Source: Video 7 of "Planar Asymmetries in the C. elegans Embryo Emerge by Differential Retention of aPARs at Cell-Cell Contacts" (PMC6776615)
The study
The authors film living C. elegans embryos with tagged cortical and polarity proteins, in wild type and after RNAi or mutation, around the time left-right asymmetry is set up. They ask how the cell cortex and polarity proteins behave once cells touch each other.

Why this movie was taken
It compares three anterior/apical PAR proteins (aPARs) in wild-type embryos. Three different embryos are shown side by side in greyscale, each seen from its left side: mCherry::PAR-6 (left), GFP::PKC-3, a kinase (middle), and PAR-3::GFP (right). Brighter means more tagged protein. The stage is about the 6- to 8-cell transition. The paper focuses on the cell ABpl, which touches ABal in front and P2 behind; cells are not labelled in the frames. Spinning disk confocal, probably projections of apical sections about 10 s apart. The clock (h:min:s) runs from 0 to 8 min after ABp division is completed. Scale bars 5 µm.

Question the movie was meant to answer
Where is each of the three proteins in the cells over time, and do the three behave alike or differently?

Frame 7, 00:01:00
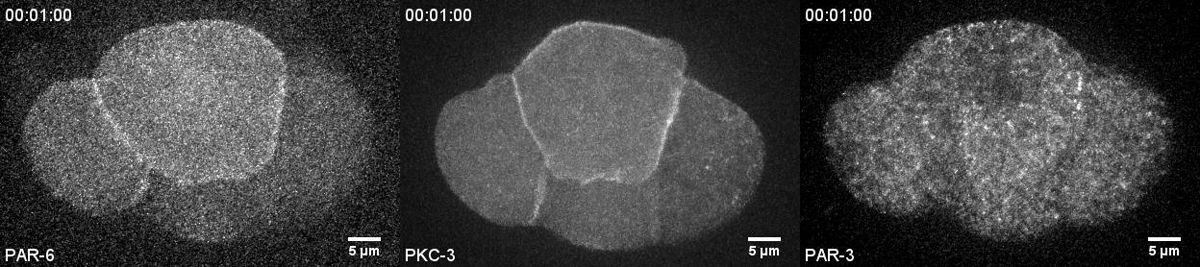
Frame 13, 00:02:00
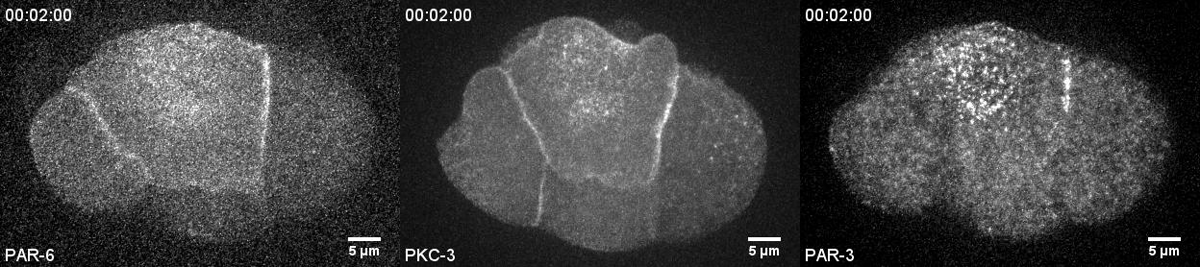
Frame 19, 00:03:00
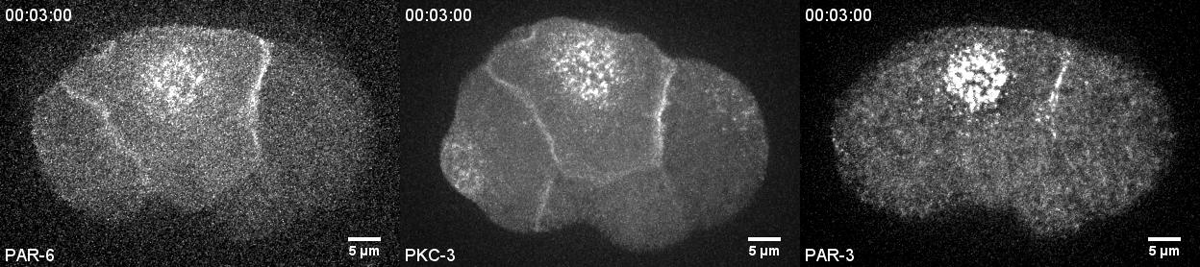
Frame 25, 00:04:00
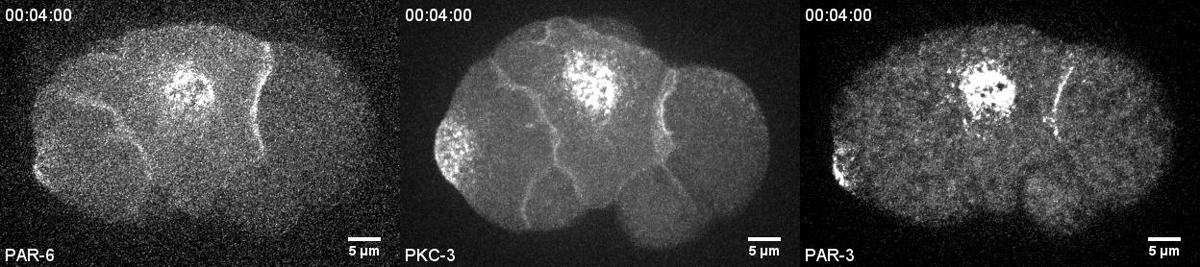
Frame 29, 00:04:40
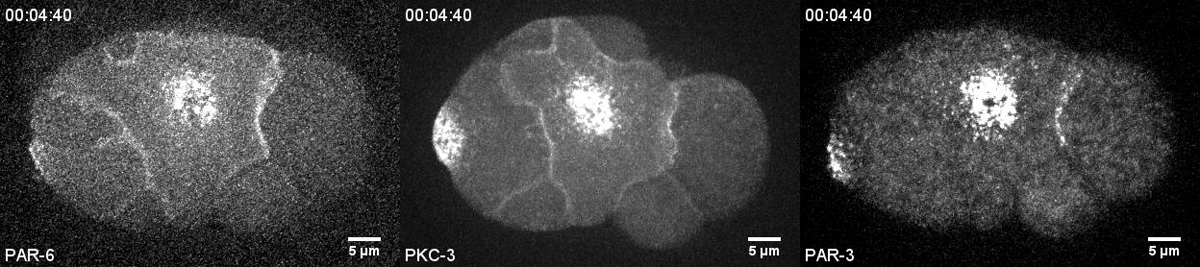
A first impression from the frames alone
PAR-3 marks only the P2 side of ABpl, while PAR-6 and PKC-3 mark both the P2 and ABal sides. Seen: beaded PAR-3 appears on the dorsal part of the P2 side from about 0:40, becomes a line by 1:20-2:00 and fades after about 4:40. No clear line forms against ABal, where PAR-6 and PKC-3 persist. Established: contacts normally lose active CDC-42 and apical PARs, so a transient PAR-3 line at a single contact is not expected from contact inhibition alone. Inference: P2 may give a local cue (Wnt/GSK-3 is a candidate), or PAR-3 may be stabilised there without the PAR-6/PKC-3 complex. It is not known which membrane holds the line.

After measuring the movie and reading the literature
PAR-3 line on one cell contact: already published
In the two independent normal worm embryos measured from the left, the polarity protein PAR-3 formed a passing line where the cell ABpl meets its rear neighbour P2 but none detectable at its front neighbour, while partners PAR-6 and PKC-3 lined both; this is real, but it is the headline result of the paper the movie comes from.

What cannot be tested comes first: these projections do not show which membrane carries the line, do not exclude a fold of cortex, and do not test whether P2 supplies the cue.

What is seen is clear. In the main movie's PAR-3 embryo, the ABpl-P2 contact carries a line above background in 5 of 5 windows between 0:40 and 4:50, and the ABal contact in 0 of 5. The same measurement finds an ABal line in 5 of 5 windows for PKC-3 and 4 of 5 for PAR-6, each in one embryo. The PAR-3 line starts at background, peaks at about 2-3.5 min and has mostly faded by 5 min. Two ABal readings lie just under threshold and an earlier measure was less clean for PAR-6 and put one PAR-3 ABal window marginally over, so a weak ABal population remains possible. PAR-6 and PKC-3 also lean towards P2, in 9 of 10 windows.

The asymmetry repeats in the one independent wild-type left-side embryo, Video 9 (3 of 3 windows against 0 of 3). Video 8's left embryo is this same embryo. On the right side, ABpr-P2 shows no line in 4 of 4 windows, as the paper says.

The best explanation is contact-specific retention or recruitment while the remaining PAR-3 flows to the medial cap. In single perturbed embryos, gsk-3 RNAi loses the P2 line (0 of 3 windows) and has PAR-3 at other contacts in some windows; cdc-42 RNAi leaves P2 detectable in 1 of 3 and ABal in 3 of 3; pac-1 keeps P2 in 3 of 3. A first measure missed the ectopic gsk-3 lines. Because gsk-3 RNAi also stops cortical flow, a local Wnt cue is not shown; the authors call it speculation. The first reader's alternative, PAR-3 stabilised without PAR-6, has some support: in the authors' ect-2 RNAi plots, contact PAR-6 is lost while PAR-3 persists early (Fig S4B). Independence from PKC-3 is untested.

The finding is the paper's own. Its abstract states it, Results describe it from this movie, Fig 3B plots it, and Figs 4, 5, 7, 8, S4B and S5 develop it. No independent report turned up.

One loose end is a faint early line at the apparent ABpr-EMS contact, above background in 3 of 4 windows of one embryo. It is weak and could be tilted membrane. The submitted finding is real and already published.

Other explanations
1. Folded or edge-on cortex at the ABpl-P2 groove (about 7%). For: the line is dorsal, near the embryo edge, in projections. Against: PAR-6 and PKC-3 line the ABal groove but PAR-3 does not; gsk-3 RNAi removes the P2 line (1 embryo). Deciding test, z-stacks, not available.
2. Detection limit hiding an equal ABal line (about 3%). For: noisy PAR-3 panel, two windows just below threshold. Against: P2 5 of 5 and ABal 0 of 5 here, 3 of 3 and 0 of 3 in Video 9 WT. A weaker ABal population remains possible.
3. PAR-3 held there independently of PAR-6 (about 35%, compatible with the main view). For: authors' ect-2 RNAi loses contact PAR-6 but keeps P2 PAR-3 until about 160 s (Fig S4B); pac-1 raises contact PAR-6 with only a slight PAR-3 change. Against: CDC-42 is needed for PAR-3 there, and all three proteins sit at this contact in wild type. PKC-3 independence was not tested in anything I saw.
4. Remnant of the 4-cell ABp-P2 line (about 25%, compatible). For: Fig 7A (n=2 plotted); Video 9 WT line in its first frames. Against: near zero at 0 s here, then rising.

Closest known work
PMC6776615 (opened; the source): same observation, timing, plots and candidate regulators; nothing is left as new in the submitted finding.
PMC9290619 (opened at matched passages): review of PAR-3/Baz including planar-polarised Baz in fly epithelia; same kind of asymmetry, other tissue, no ABpl case in those passages.
PMC8484649 (opened by word search, no match for PAR-3, PAR-6 or Dutta): Wnt-dependent cortex asymmetry in EMS; other cell and proteins.
PMC11383301 (not opened, abstract): unipolar PAR-3 in the zygote; other stage, no contact.

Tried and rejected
Video 8 left as a replicate: same embryo. Path contrast in Video 9: one early-WT corridor was misplaced and visible gsk-3 lines were missed, so a ridge filter with corrected positions replaced it; this choice was made after seeing the first result. ABal corridor values after about 390 s discarded. Bleaching, saturation and splicing rejected as causes. Equal PAR-6 and PKC-3 on both sides rejected for 9 of 10 windows. Searches found no independent report.

